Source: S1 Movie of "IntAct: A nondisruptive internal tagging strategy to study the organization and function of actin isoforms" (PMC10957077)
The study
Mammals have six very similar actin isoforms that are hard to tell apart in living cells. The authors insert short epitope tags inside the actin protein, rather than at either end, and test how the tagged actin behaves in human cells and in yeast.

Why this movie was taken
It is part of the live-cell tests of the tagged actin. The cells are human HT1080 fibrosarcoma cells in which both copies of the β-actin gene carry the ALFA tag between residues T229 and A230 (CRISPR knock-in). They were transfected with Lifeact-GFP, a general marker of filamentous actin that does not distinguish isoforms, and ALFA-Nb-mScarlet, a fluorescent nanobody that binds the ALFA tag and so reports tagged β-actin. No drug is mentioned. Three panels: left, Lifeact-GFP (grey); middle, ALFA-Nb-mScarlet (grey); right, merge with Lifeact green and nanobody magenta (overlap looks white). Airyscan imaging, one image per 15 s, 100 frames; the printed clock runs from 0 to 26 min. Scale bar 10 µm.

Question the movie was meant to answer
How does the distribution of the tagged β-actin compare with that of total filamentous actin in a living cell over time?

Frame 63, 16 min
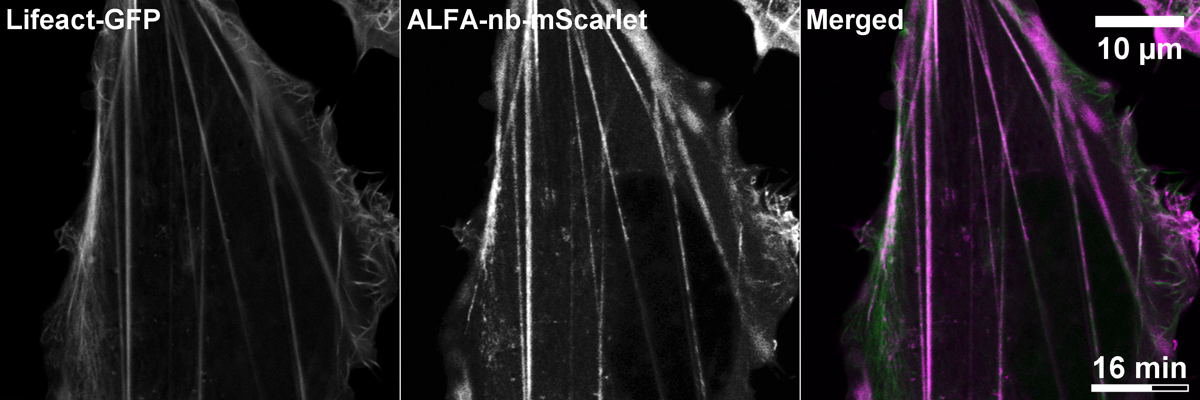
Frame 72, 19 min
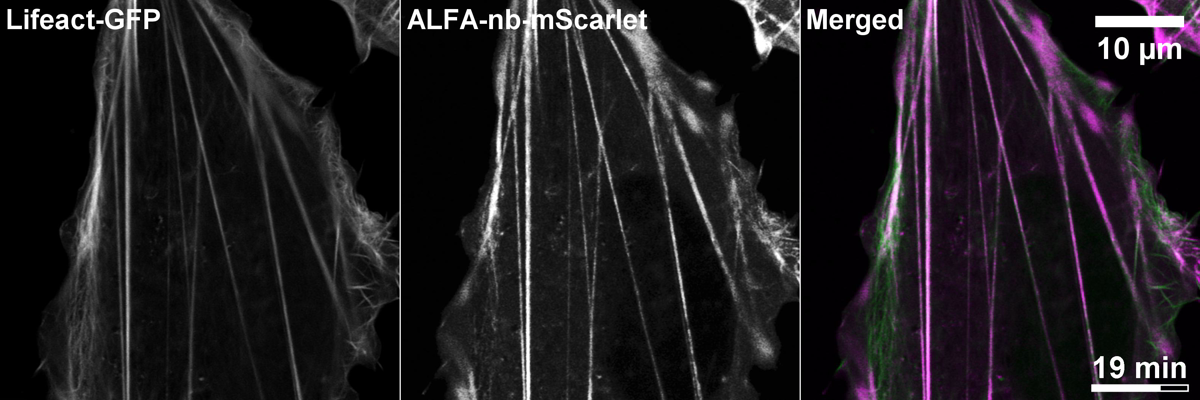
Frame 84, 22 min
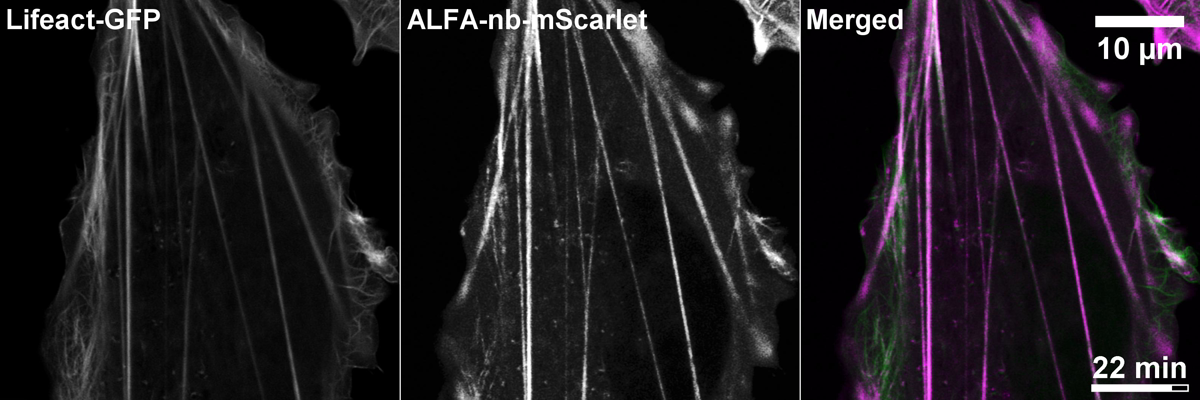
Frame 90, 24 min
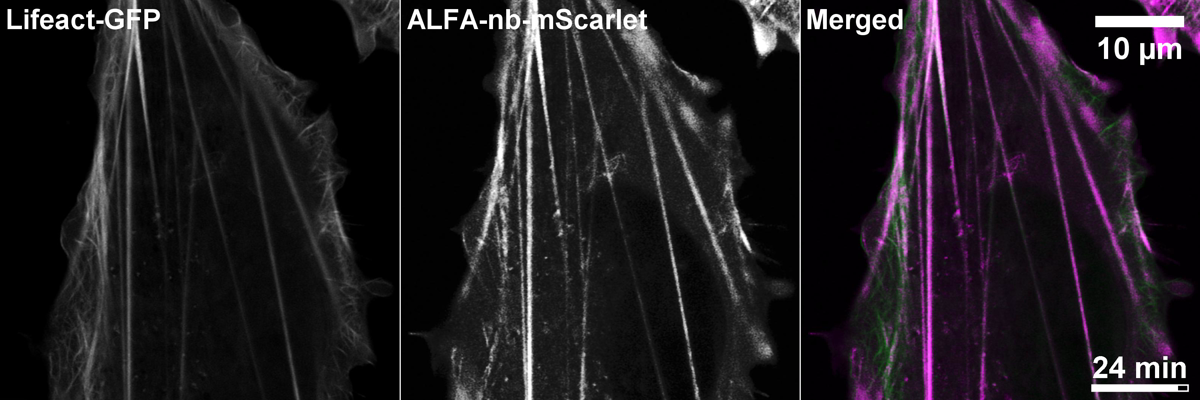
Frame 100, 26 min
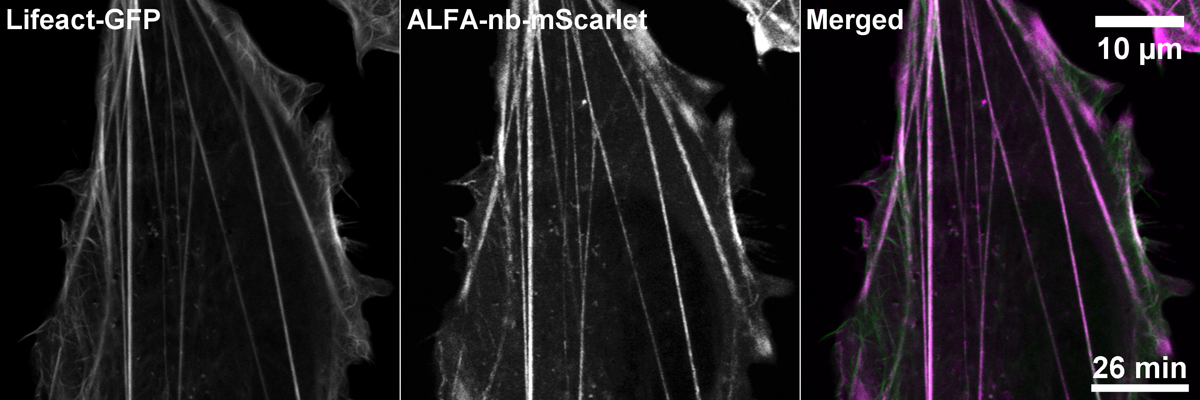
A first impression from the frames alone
A small curled structure by the nucleus is nanobody-rich and almost absent from Lifeact. A faint nanobody-labelled strand lies along this border at about 16–18 min. A small curl or tangle is seen there in most sampled frames from about 20 min, is clearest at 23–24 min and is gone by 25–26 min. Lifeact shows little of it. It reverses the rule that fine, loose actin favours Lifeact, and it lasts too long to be only channel delay. Lifeact is known to bind poorly to cofilin-decorated filaments, so it could be cofilin-rich actin, actin on a perinuclear compartment or a nanobody aggregate; this is a guess. The notes treat the curl only as a brief event near 24 min.

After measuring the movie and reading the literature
Curled actin near the nucleus shows in both probes
A small, restless curl of actin beside the nucleus looks visible only to the β-actin probe, but brightening the general actin channel shows the same curl in almost every frame; only a few frames stand out, two of them when the general actin channel is dim across the cell.

The first reader saw a small curl at the pole of the nucleus in the tagged β-actin channel and thought Lifeact nearly missed it. If true, this would suggest actin hidden from Lifeact, for instance by cofilin. No marker, untagged control movie or second cell is available, so mechanism and identity cannot be tested; what can be tested is whether Lifeact shows the curl.

The structure is real. A thin strand lies along the nuclear border from about frame 61, gathers into a knot near frames 71-74, opens into a changing ring or tangle through frame 95 and breaks up. Similar perinuclear curls are obvious in Lifeact early in the movie.

Lifeact shows it. With the dim late Lifeact panel stretched like the nanobody panel, the same strand, knot and ring appear. Lifeact on the nanobody-defined pixels exceeds displaced nulls by over 3 SD in 35 of 40 frames and over 2 SD in 39; the same pixels on Lifeact 25 frames earlier pass in 1 of 40. The nanobody-to-Lifeact ratio, 2.1-2.3, is like other perinuclear actin (1.8-2.1) and stress fibres (2.4). The measurement can see a difference: left-edge actin gives about 1.0. So the curl lacks the Lifeact bias of the edge, but it shares this with other fine perinuclear actin.

Some measurements go against this. Channel correlation falls below 0.5 in 8 of 40 frames, the curl ratio is above other perinuclear actin in 30 of 40, and frames 77, 89 and 90 exceed the stress-fibre ratio by over a quarter. Frame 90 is the one frame where Lifeact is not distinguishable from its null; there the nanobody triples locally while Lifeact barely changes.

Two acquisition effects coincide. Lifeact contrast drops across the central cell in frames 87-90, from about 18 to 12, while nanobody contrast is flat; this is when the curl looked clearest in nanobody. The probes were imaged sequentially, and in 5 of 5 regions Lifeact matches the previous nanobody frame much better than the next, from which I infer a delay of several seconds. These probably explain frames 89-90, but the local nanobody tripling may be a genuine brief event, and frame 77 is unexplained.

Lifeact-cofilin competition is established in vitro and Lifeact-poor, cofilin-rich filopodial regions exist. Nothing here requires either. An aggregate is unlikely, given the matching Lifeact shape and diffuse nanobody in untagged cells. The other movies cannot test it. The paper reports overall co-localisation above 0.8 and shows this cell at three times, without the curl; what I found agrees with it.

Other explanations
1. Cofilin-decorated actin poorly bound by Lifeact (about 3% for the whole structure, about 8% for the frame-90 burst). For: Lifeact competes with cofilin (PMC7717565); cofilin-rich and Lifeact-rich stretches separate in growth-cone filopodia (PMC9068697); frame 90 is not significant in Lifeact. Against: Lifeact labels the curl in 39 of 40 frames at over 2 SD. Untested, no cofilin marker.
2. Nanobody aggregate or nanobody on a non-actin compartment (about 3%). For: no marker at the site. Against: filamentous shape, same shape in Lifeact, diffuse nanobody in untagged cells (S9C).
3. Isoform effect, filaments relatively rich in β-actin (about 5%). For: ratio about twice that of edge actin, slightly above other perinuclear actin in 30 of 40 frames. Against: ratio equals that of stress fibres; probe kinetics, depth, bleaching or colour-dependent focus could do the same.
4. Bleed-through making the channels look alike (about 3%). Against: edge and stress-fibre ratios differ about twofold; the frame-90 nanobody burst is not mirrored in Lifeact.
5. Identity: actin on mitochondria, Golgi or endosomes. Dark worm-like and round bodies lie beside the curl in Lifeact. Plausible, untested.

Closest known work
Nearest: PMC10957077 (source, opened): same cell, general co-localisation of the two probes; only the undescribed curl is left as extra, and it fits that conclusion. PMC11076292 (opened, passages): transient interphase actin waves on mitochondria with Lifeact in HeLa and COS-7; similar cycling cytoplasmic actin, but no organelle marker here to compare. PMC5575334 (opened, passages): Golgi-associated actin meshwork with FMNL2/3; possibly similar place, but fixed staining and formin expression. PMC7717565 (opened, passages): Lifeact competes with cofilin in vitro. PMC9068697 (opened, passages): cofilin-rich, Lifeact-poor filopodial stretches; different place and cell. PMC10976963 (opened, passages): probes with different kinetics label fast and slow actin differently. PMC12868199 (search result only): perinuclear actin rim. Nothing firm is left as new.

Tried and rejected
First ratio run returned nothing; replaced by a masked Gaussian background. Choosing pixels from the nanobody alone favours that channel, and an intensity mask could hide the brightest curl pixels; redone with symmetric choice and a time-median fibre mask. Channel misregistration is 0.5 pixel or less. The merge is a near-linear copy of both channels, no hidden scaling. The first template-null run stopped on an index error and was completed for all 40 frames with a negative control. My first idea of a frame-wide nanobody rise at frame 90 was dropped: nanobody contrast is flat and Lifeact dips. Curl-box ratios in frames 1-30 were discarded because moving fibres cross it. The single-frame flash count is contaminated by moving fibres and was used only as a guide.

